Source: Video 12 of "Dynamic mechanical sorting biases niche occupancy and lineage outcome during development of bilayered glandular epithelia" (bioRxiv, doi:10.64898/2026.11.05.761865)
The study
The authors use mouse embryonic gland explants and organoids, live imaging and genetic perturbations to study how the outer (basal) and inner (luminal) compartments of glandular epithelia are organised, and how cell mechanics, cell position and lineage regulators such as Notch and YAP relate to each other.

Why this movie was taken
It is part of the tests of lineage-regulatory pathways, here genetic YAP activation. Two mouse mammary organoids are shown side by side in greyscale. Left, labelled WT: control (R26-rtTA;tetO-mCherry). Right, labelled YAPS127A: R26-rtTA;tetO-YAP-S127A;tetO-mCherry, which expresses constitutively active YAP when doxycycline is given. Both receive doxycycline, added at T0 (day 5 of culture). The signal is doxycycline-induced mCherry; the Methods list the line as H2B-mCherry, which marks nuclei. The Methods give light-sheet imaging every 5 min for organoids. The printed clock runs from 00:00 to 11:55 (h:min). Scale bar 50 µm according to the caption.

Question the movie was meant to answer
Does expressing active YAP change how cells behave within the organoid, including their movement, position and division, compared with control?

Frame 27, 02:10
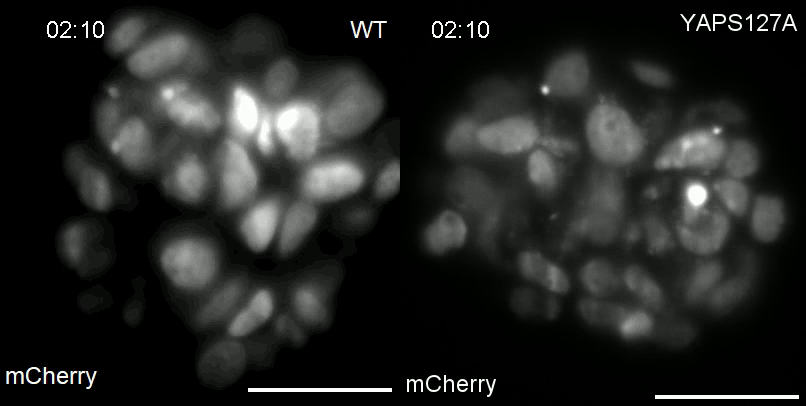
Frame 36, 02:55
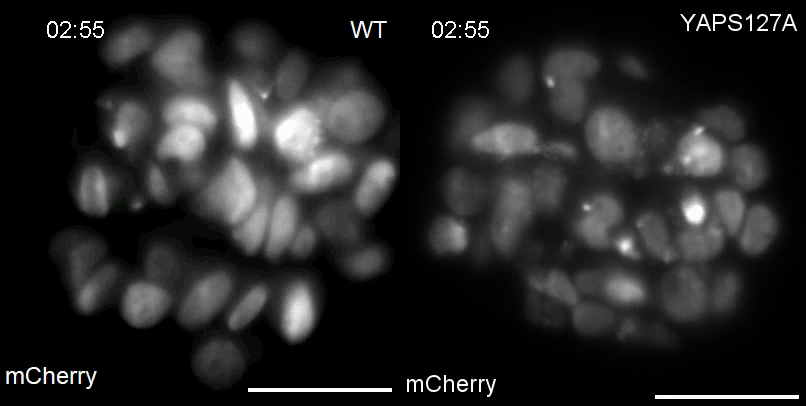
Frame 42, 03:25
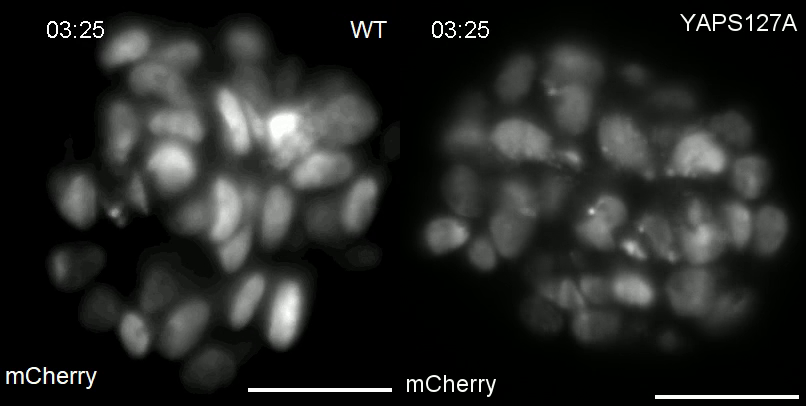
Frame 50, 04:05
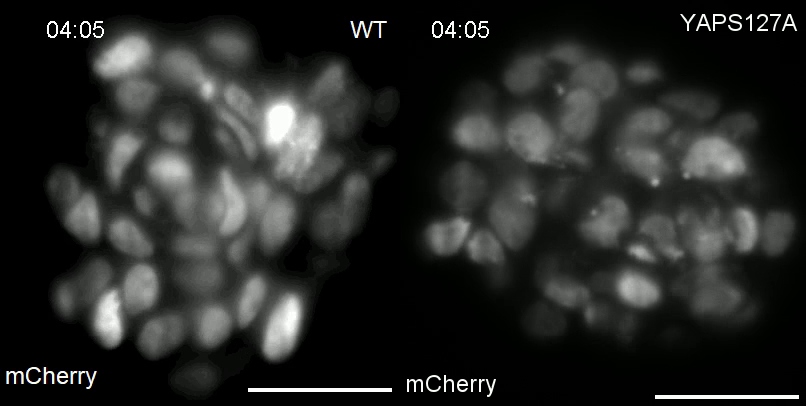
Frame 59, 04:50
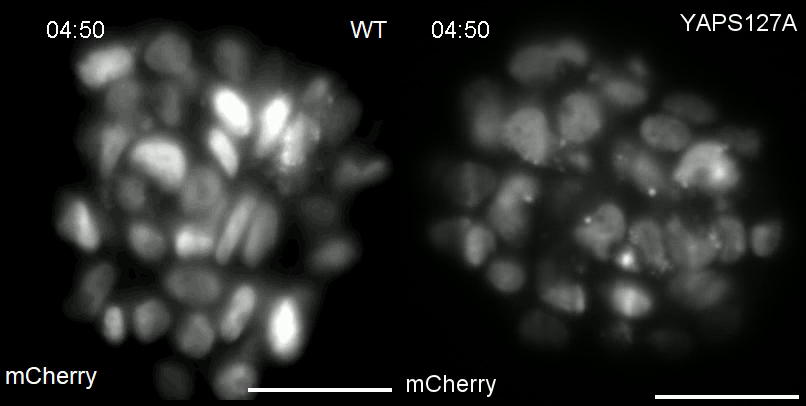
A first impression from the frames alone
A long-lived granular, wispy mCherry domain accompanies intact nuclei for about 8 hours. Granular material lies beside the brightest nucleus from about 01:40 and is recognisable in the same neighbourhood at 04:05, 05:45, 07:05, 08:30 and 09:50, changing from fine grain to wisps to bright granules and back. A single apoptotic nucleus would usually collapse and clear faster, and the earlier corpse in this organoid dispersed in about an hour. A resident phagocytic epithelial cell that keeps receiving nuclear debris, reporter held in lysosomes, or debris trapped at a narrow apical seam could explain the persistence. The notes treated this mostly as separate episodes, but it may be one structure.

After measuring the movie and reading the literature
Grainy nuclear-label patch lingers about three hours
In one control mammary organoid, a cell-sized grainy patch of nuclear label can be followed by eye beside a bright intact nucleus for about three hours; similar patches appear nearby before and after, but the movie does not show one object lasting eight hours or say what the patch is.

The tests that would identify this patch cannot be run: the file is a single optical section of one reporter, without the z-stack or any marker of death, lysosomes, membranes or apical surfaces. The one available test of the eight-hour claim, whether the pattern can be carried across time, came out against it.

What is seen is narrower. In the one control organoid, one ragged, cell-sized granular body appears beside a saturated nucleus at about 03:20 and can be followed by eye until about 06:25. Its fine texture lies at the 87th to 98th percentile of similarly bright places in that organoid, high but not extreme. The same measure finds a visible corpse at frames 18 to 21 but misses it in other frames. Two other texture scores gave no support, and relative texture beats the organoid's own 95th percentile at only 3 of 22 sampled points. Frame differences and brightness show no splice.

A short granular episode at 01:35-01:55 and another at about 08:05-09:15 are separated from the main one by two gaps of about an hour and a half. A smooth nucleus fills the place in the first gap and a smoother nucleus-like body in the second; the bright neighbour changes too. Neighbouring frames match in 30 of 37 cases within the main episode, but less well than ordinary tissue, and the match is nearly gone by 50 minutes. Several objects passing the same site is the simpler reading of the full span.

The likeliest content is chromatin debris. Overt fragmentation occurs elsewhere in this organoid, the YAP organoid carries puncta, and one of three fixed control panels shows irregular mCherry clumps. No collapse leading to the patch was seen, so this is inference. Reporter in the lysosomes of a living cell, or overlapping coarse nuclei, remain possible. A cavity opens alongside by 11:25-11:55, too late to serve as a test of a seam.

Sampled frames of three NLS-mKate2 movies show no matching patch, a weak negative because the reporter differs.

The paper, in the text searched and in Figs 5 and S5, does not discuss it. Mammary epithelial cells are known to engulf dead cells (PMC3022573; PMC5022528), and mCherry persists in lysosomes. Lingering debris needs no new biology; its main value is as a caution for nuclear tracking.

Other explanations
(1) Several objects at one site over the 8 h (about 75% for the whole span; compatible with debris in each). For: two gaps of about 1.5 h, pattern memory lost by 20-50 min, changing bright neighbour. Against: same neighbourhood; a single section cannot exclude leaving the plane and returning.
(2) Reporter in lysosomes or autophagic vesicles of a living, strongly expressing cell, about 20%. For: mCherry fluorescence persists in lysosomes (PMC3931630); it lies next to the brightest nucleus. Against: H2B fusion, very bright, cell-sized.
(3) Coarse-textured intact nucleus, or overlapping nuclei blurred by scattering, about 25%. For: nucleus-like form at frames 79-97; only 3 of 22 points exceed the organoid's own 95th percentile for relative texture. Against: ragged border, and the 98th percentile of brightness-matched places at frames 50-59.
(4) Debris in an apical seam: a location for (best explanation), not exclusive. For: a dark cavity with a few granules opens alongside by frames 138-144. Against: the body is broad, and the cavity comes later.
(5) Compression or display artefact, below 5%: the texture is local and moves with tissue.

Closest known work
Nearest: PMC3022573 (opened, passages): mouse mammary epithelial cells engulf apoptotic cells via MerTK; about one third of cultured cells took up corpses in 4 h. Same: mammary epithelium clearing dead cells. Differs: involution and added thymocytes, no live following in organoids. What is left as new: only a possible time course (about 3 h, one body) of nuclear-label fragments in an unperturbed organoid, with engulfment undemonstrated.
PMC5022528 (opened, passages): Rac1-dependent engulfment; about 20% of wild-type cells engulf corpses; without Rac1 corpses pile up in lumens. Covers engulfed and luminal debris, not time-lapse persistence.
PMC3931630 (opened, passages): mRFP/mCherry fluorescence persists in lysosomes.
PMC11390485 (opened, passages): hair follicle stem cells clear neighbours.
PMC13181137 (opened, abstract passage only): prostate epithelial cells as main phagocytes in regression.
PMC9851507 (search listing only): Rac1 and mammary cell turnover.

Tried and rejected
Hessian blob score: dropped because nuclear crests score as high as the domain and it missed the visible corpse at frames 17 and 19; its result went against the finding. h-maxima count: too coarse (1-3 per disc everywhere), heat map highlighted only text; also gave no support. Top-hat kept because it picks up the corpse at frames 18-21, but not at 17, 23 or 25, and it cannot tell debris from a coarse nucleus. Cross-movie top-hat: reporter, scale and display differ, and WT 95th percentile (1.98) is close to the mKate2 panels (1.30-1.91), so it does not show a control-organoid excess.

